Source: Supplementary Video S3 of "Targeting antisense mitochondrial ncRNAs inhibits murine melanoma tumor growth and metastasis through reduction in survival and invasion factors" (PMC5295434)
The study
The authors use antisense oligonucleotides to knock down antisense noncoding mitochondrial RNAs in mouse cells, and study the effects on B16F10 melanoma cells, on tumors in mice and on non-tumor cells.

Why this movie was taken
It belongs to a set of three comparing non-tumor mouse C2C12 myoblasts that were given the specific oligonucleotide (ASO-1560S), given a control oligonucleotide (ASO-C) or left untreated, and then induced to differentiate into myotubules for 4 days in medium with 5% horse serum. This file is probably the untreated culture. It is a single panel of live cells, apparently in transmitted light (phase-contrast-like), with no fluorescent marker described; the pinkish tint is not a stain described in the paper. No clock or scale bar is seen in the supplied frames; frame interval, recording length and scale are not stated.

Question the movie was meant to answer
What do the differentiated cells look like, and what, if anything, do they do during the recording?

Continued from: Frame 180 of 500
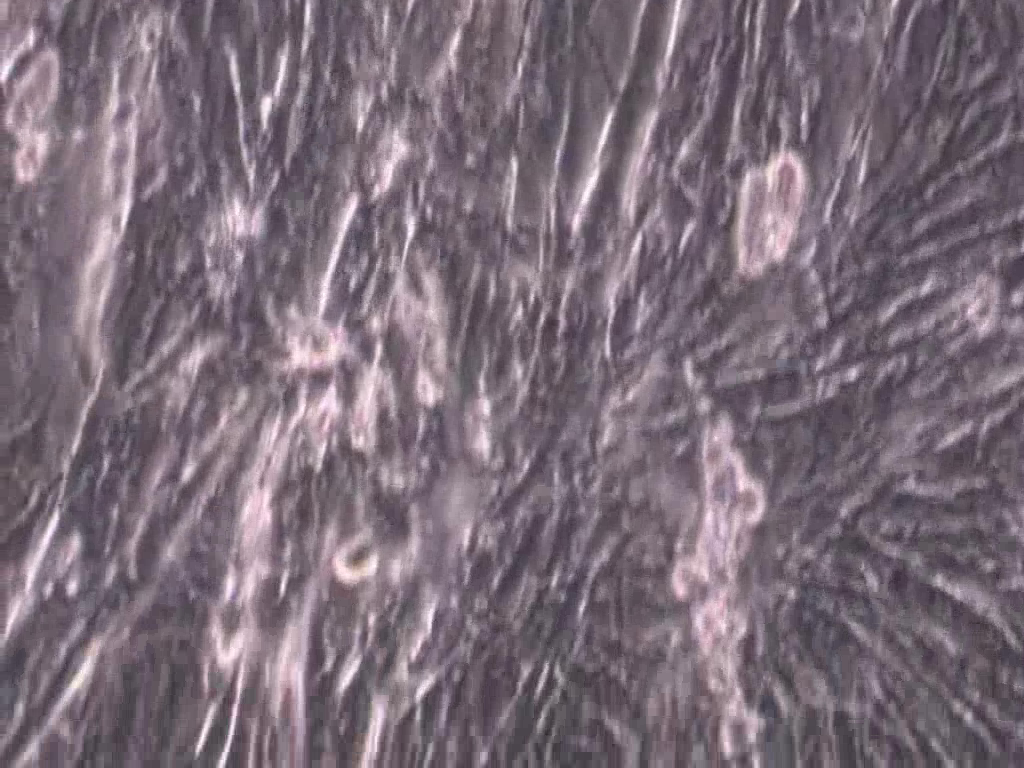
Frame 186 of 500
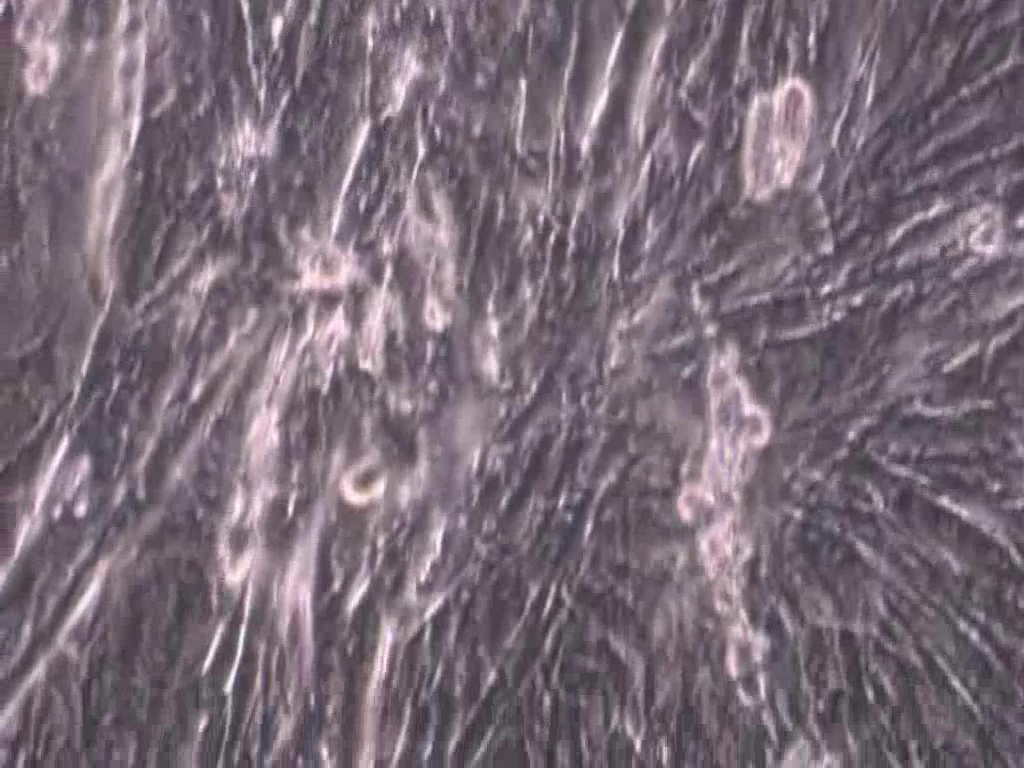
The muscle sheet relaxes in this interval, coming down from the contraction that peaked around frame 180. The paired rounded bodies and the splayed cluster, which had been pulled apart, close again by about frame 185, and the beaded chain and neighbouring spindles settle back with them. A quick pull followed by a slower return over a few frames is what calcium release and then reuptake, with elastic recoil of the sheet, would give. The next contraction has not begun.

The beaded chain can now be followed almost to its far end, where it narrows to a thin loop among aligned spindles, much as it thins to a thread at the other end. Tapering at both ends along the myotube axis tips the balance slightly toward one collapsed, blebbing myotube, though a row of dying cells remains possible. The neighbouring spindles radiate from its side. In confined C2C12 cultures, aster-like arrangements concentrate compressive stress and favour differentiation, but any such stress here is a guess.

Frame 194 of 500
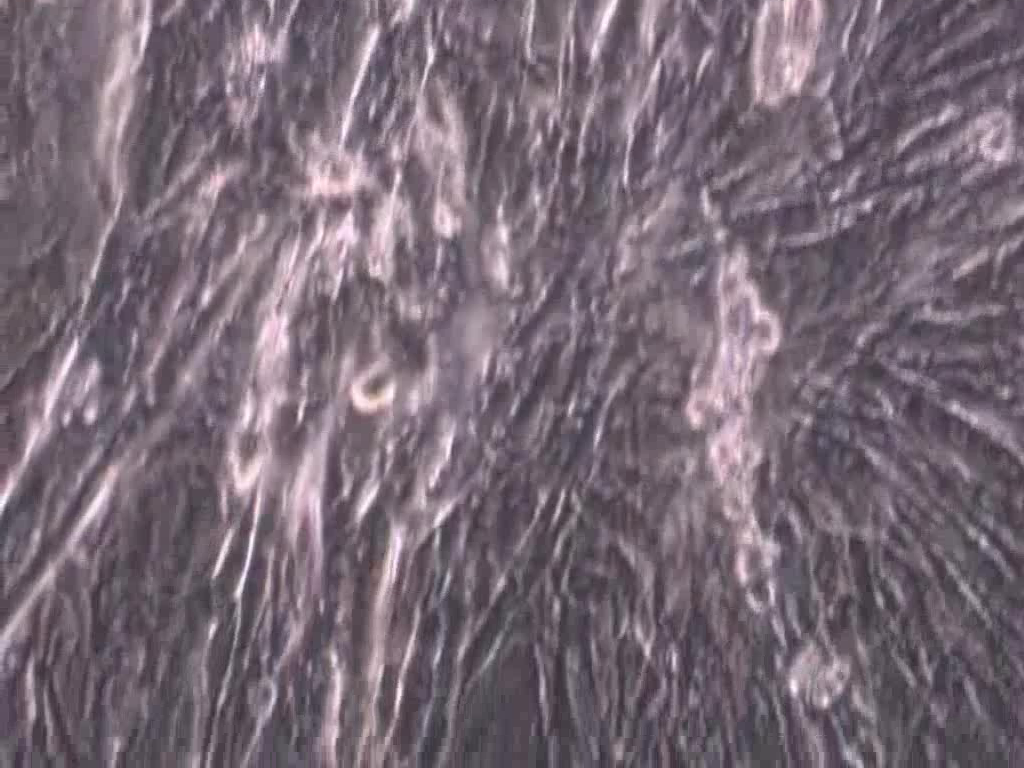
The sheet contracts once, peaking around frame 190, and is relaxed again by about frame 194. The paired rounded bodies and the upper part of the beaded chain are pulled one way along the chain, the splayed cluster is pulled sideways away from them, and the spindles on the chain's far side spread the other way. These opposed movements start together while the view slides steadily, so they come from contraction within the sheet.

The slide brings in a compact, granular, rounded clump just past the chain's tapered end and nearly in line with it. It is probably a dying cell or a small group of them. Its position could mean that one degenerating myotube broke into pieces, but separate cells dying along the same alignment track would look the same, so the case for a single collapsed myotube is weaker. Around the clump, thin spindles run closely packed and mostly parallel, without the wide fanning seen beside the chain. No further blebbing, detachment or fusion occurs.

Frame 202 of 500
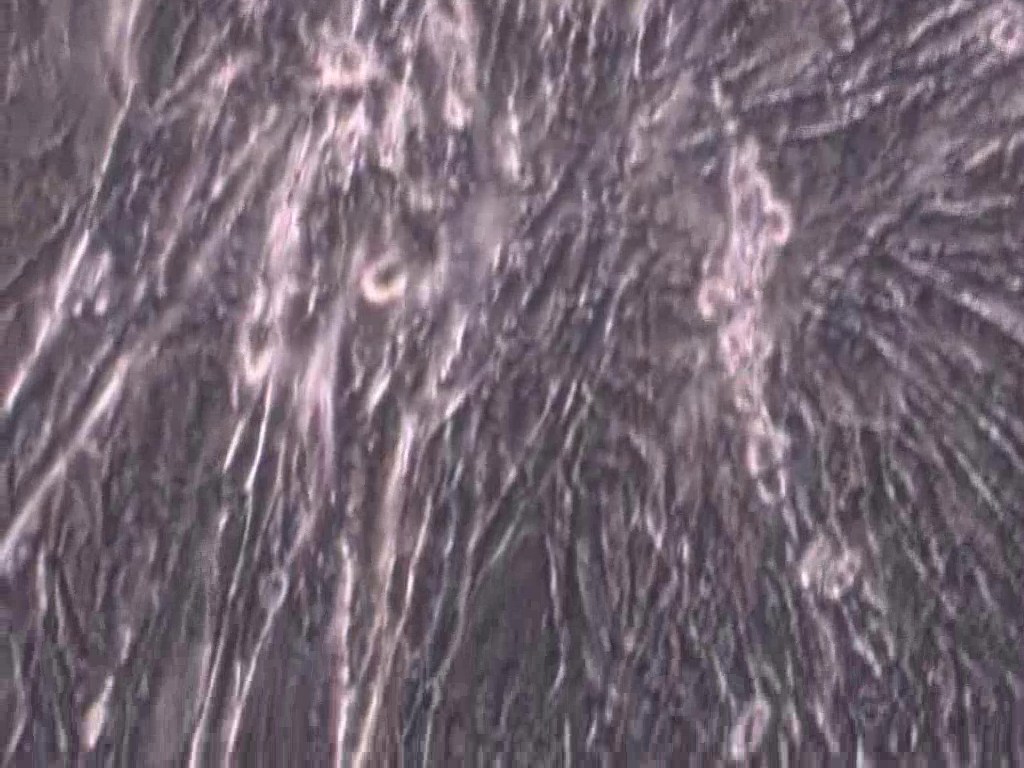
The sheet beats once, around frame 200. The beaded chain and the granular clump move apart along the line between them, widening their gap by 2-3%, and come back together by frame 202. The tissue between them is therefore being stretched, while the shortening that pulls on it must lie elsewhere, probably in cells beyond the chain or among the packed spindles past the clump. Refractile bodies that look dead or loose serve here as passive markers of the muscle around them.

The slide exposes more of one long, smooth, nearly straight band running away from the splayed cluster. It is probably a myotube, though its nuclei and striations cannot be resolved. It hardly moves during the beat, so it is either not contracting or held tightly at both ends.

Another small refractile body appears beyond the granular clump, but to one side of the beaded chain's line. It is probably a separate dying or loosely attached cell. This slightly favours scattered cell loss over one fragmented myotube, although it does not settle the chain's origin. No fusion is visible.

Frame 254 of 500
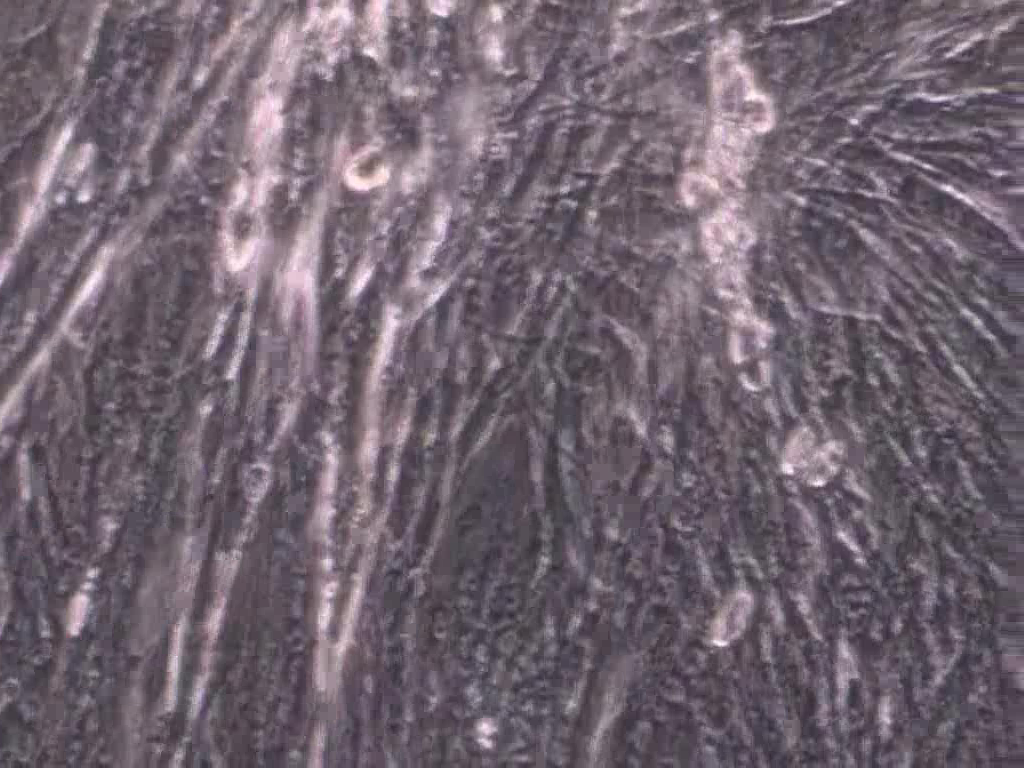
The muscle sheet beats five times here, peaking near frames 209, 220, 230, 239 and 249, and for most of the interval the view holds still, so the movement is unmistakably that of the tissue. Each time, the beaded chain and the granular clump are pulled apart by 2-3% of their spacing within one or two frames and close again over about three more. The chain also shifts slightly against the hook-shaped body. About a quarter of the field barely moves, including much of the long smooth bands. All the moving parts start within a frame of one another.

Opposite movement on the two sides of the stretched gap points to calcium-driven shortening in separate groups of myotubes, timed together. In other work, C2C12 myotubes rarely contract robustly on their own under conventional conditions (PMC4650824), so a rhythm this steady could be intrinsic to a well-coupled sheet or imposed by external pacing; neither can be seen here.

Below the hook-shaped body, two long bright borders converge to a narrow point. They could be the two edges of one tapering myotube or two neighbouring cells meeting tip to tip, and they do not merge further. The late sideways shift moves everything together. The refractile bodies neither bleb further nor detach.

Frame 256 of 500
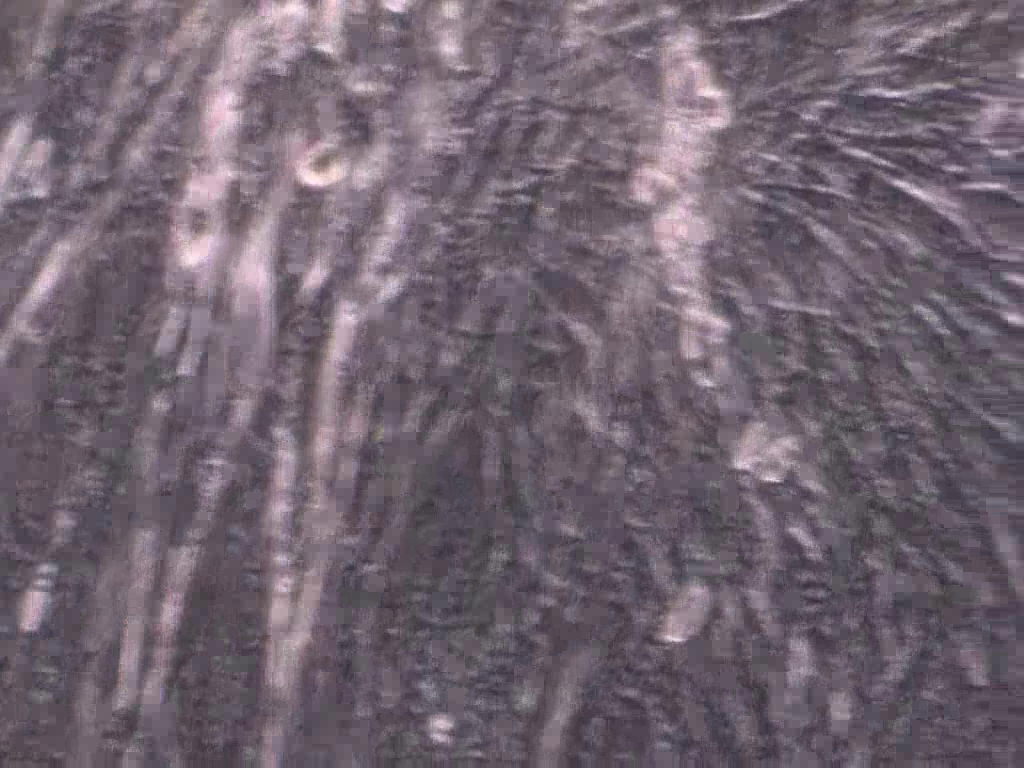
The muscle sheet is between beats over these two frame steps. The beaded chain and granular clump sit at their resting distance, having closed up after the contraction near frame 249. They shift sideways, across the cell axis, together with the hook-shaped body and the long converging borders, as a moving view would make them do. With the earlier interval of about ten frames, the next contraction is nearly due, so this is the refilled, relaxed phase of the calcium cycle and not inactivity.

The thin spindles and borders lose definition as the slide speeds up, which is motion blur and not retraction or loss of adhesion. So short an interval cannot show fusion, which in C2C12 cultures takes far longer to remodel cell shape.

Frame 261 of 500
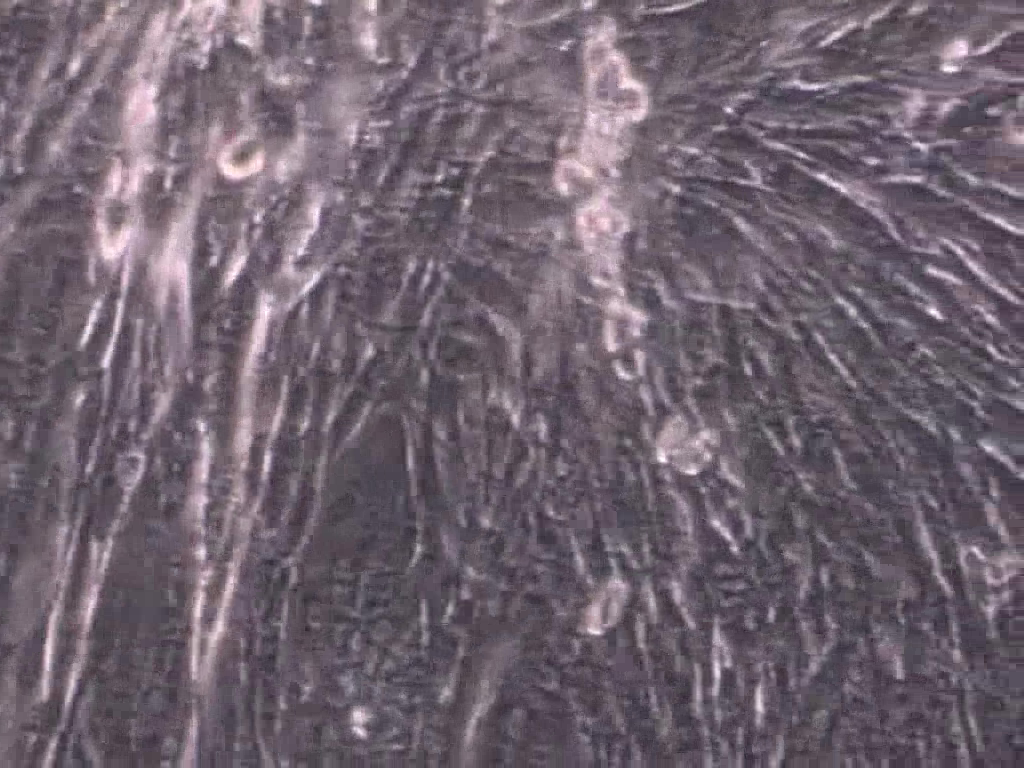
The sheet contracts once in this short interval. The gap between the beaded chain and the granular clump opens by 2-3% from frame 257, is widest at about frame 258, and is nearly closed again by frame 261. The pull is the same size and in the same place as in the earlier beats, so these cells return to one resting length and repeat the same contraction, as myotubes cycling calcium through the sarcoplasmic reticulum would. The sideways slide carries everything along at the same time, which makes the beat easy to overlook.

With the borders sharp again, the fine processes prove intact, so the softening was motion blur and not loosening. The two long edges below the hook-shaped body still converge without merging, so nothing suggests fusion there. The band beside them forks at its upper end, which could be a branched myotube or a second cell lying against its tip. Nearby, spindles arch around a smooth, featureless wedge, probably a thinly spread cell or a bare patch of substrate.

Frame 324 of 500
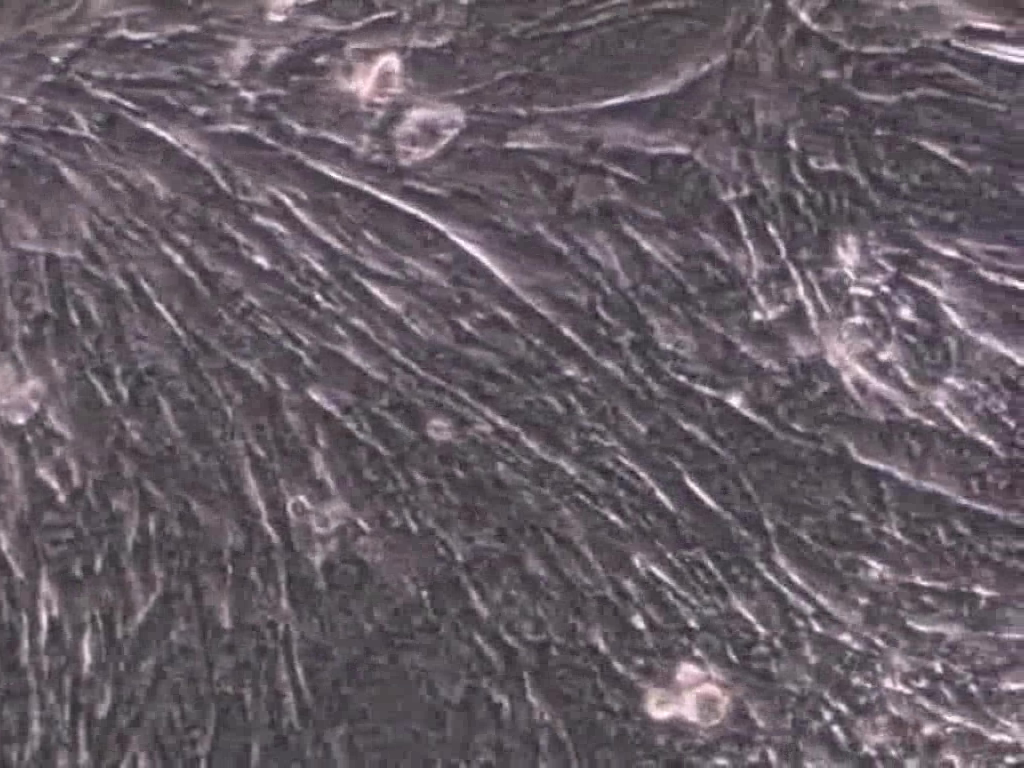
The sheet beats about six times while the view travels along the spindle fan, still once every ten frames or so. The beats near frames 297 and 306, when the slide is slow, are the clearest; the last one falls in a fast slide and is less certain. The beaded chain is pulled lengthwise, away from the granular clump, the spindles on the fan's far side move the opposite way, and the cells around the rounded trio shift sideways. Everything returns between beats. The middle of the fan moves least, so its slender cells are probably pulled from both ends more than they contract themselves.

The fan beside the chain proves to be a large alignment domain. Its cells converge on the chain's flank and spread without a break toward the opposite edge, where a ragged, refractile cluster interrupts them. Contact guidance would carry one orientation this far, but whether cell loss at the convergence helped set it is a guess.

Near the rounded pair, a thinly spread cell has a concave edge running to a junction of crossing spindles, probably because actomyosin tension is held between anchored points. No fusion is visible.

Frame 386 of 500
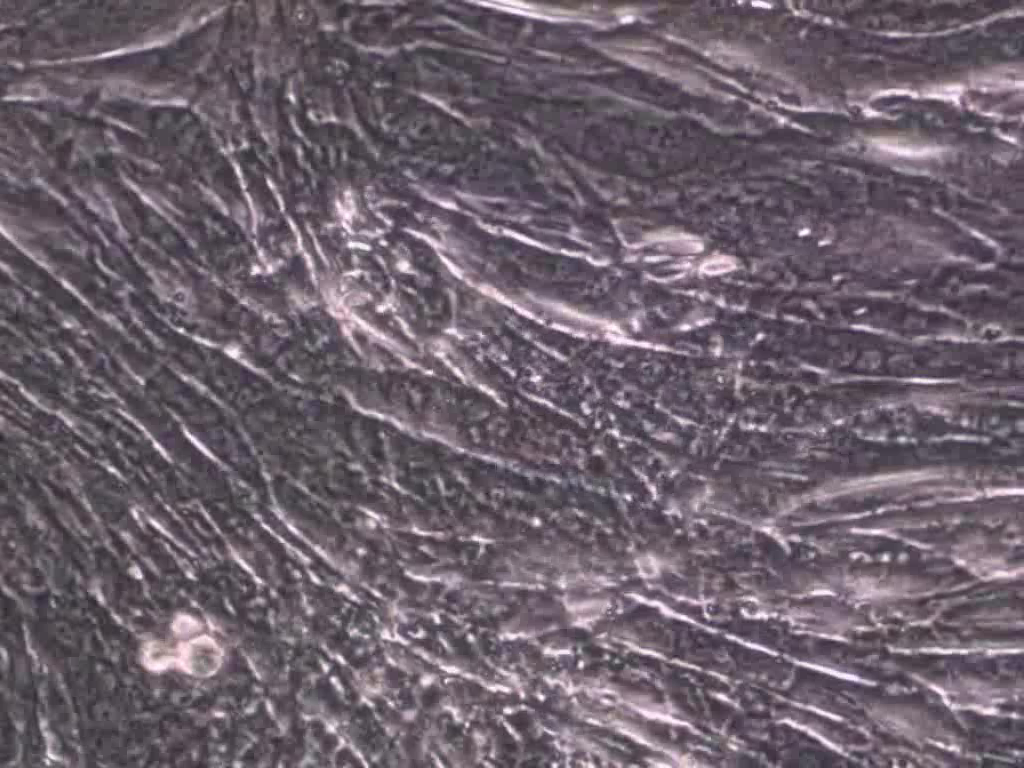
The sheet beats about seven times here, and in the second half, with the view nearly still, four beats peak near frames 356, 366, 376 and 386. The refractile pair beside the curved bands and the rounded trio move apart by a few per mille to one per cent of their spacing and come back each time. Cells in the granular zone between them sweep toward the broad parallel bands. That movement dies out farther along the bands, so the bands shorten slightly with each beat: contractile myotubes probably lie there, while the zone behind is stretched. Frame 386 itself is near the peak of a contraction.

The newly exposed region also looks more like mature muscle than the spindle fan: broad, parallel bands, some holding rows of rounded profiles. These could be nuclei lined up within myotubes, the best hint of fusion so far, but vesicles or overlying debris would look similar. An arched, smooth band converges with thinner processes, probably a myotube anchored under tension. The granularity that emerges is the slide blur clearing, not cells breaking down.

The ragged cluster lies where the fan turns into this domain, so cell loss or piling-up may again accompany an alignment mismatch, though which came first is unknown.

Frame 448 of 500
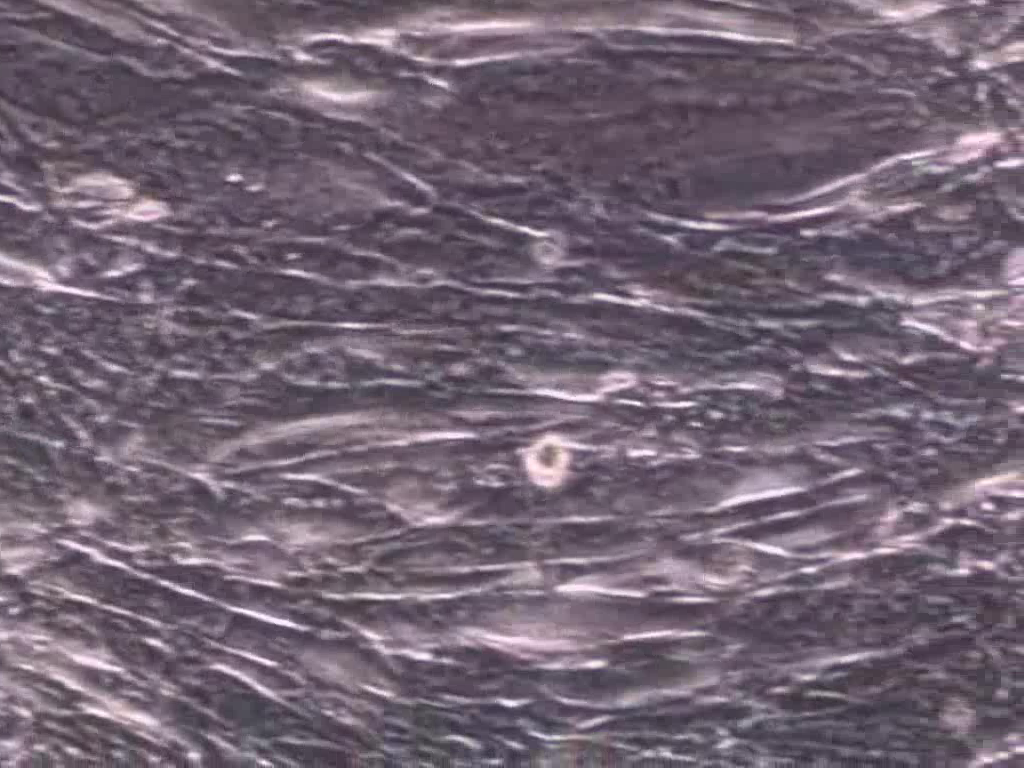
The myotube-rich domain relaxes from the beat at frame 386 and then contracts six more times while the view slides along the fibre axis. The zone around the refractile pair moves toward the bands, while the bands on the far side of the bright ring-shaped body move back toward it. The two movements meet, so this stretch of bands shortens along its own length. That is the strongest sign so far that the broad bands themselves contain working sarcomeres, even though no striations are resolved. The ring-shaped bodies lie near the meeting zone and shift little, which makes them poor markers of the beat.

The domain extends much farther than it first appeared, with broad, smooth bands continuing nearly in parallel. One especially wide, dark territory is bounded by a curved bright edge. It may be a large myotube or several lying side by side, since no internal borders are resolved. The rows of rounded profiles do not become clearer as nuclei.

Farther along, the bands bend and ragged refractile material reappears, again loosely associating probable cell loss with a change in alignment. No detachment or fusion is visible.

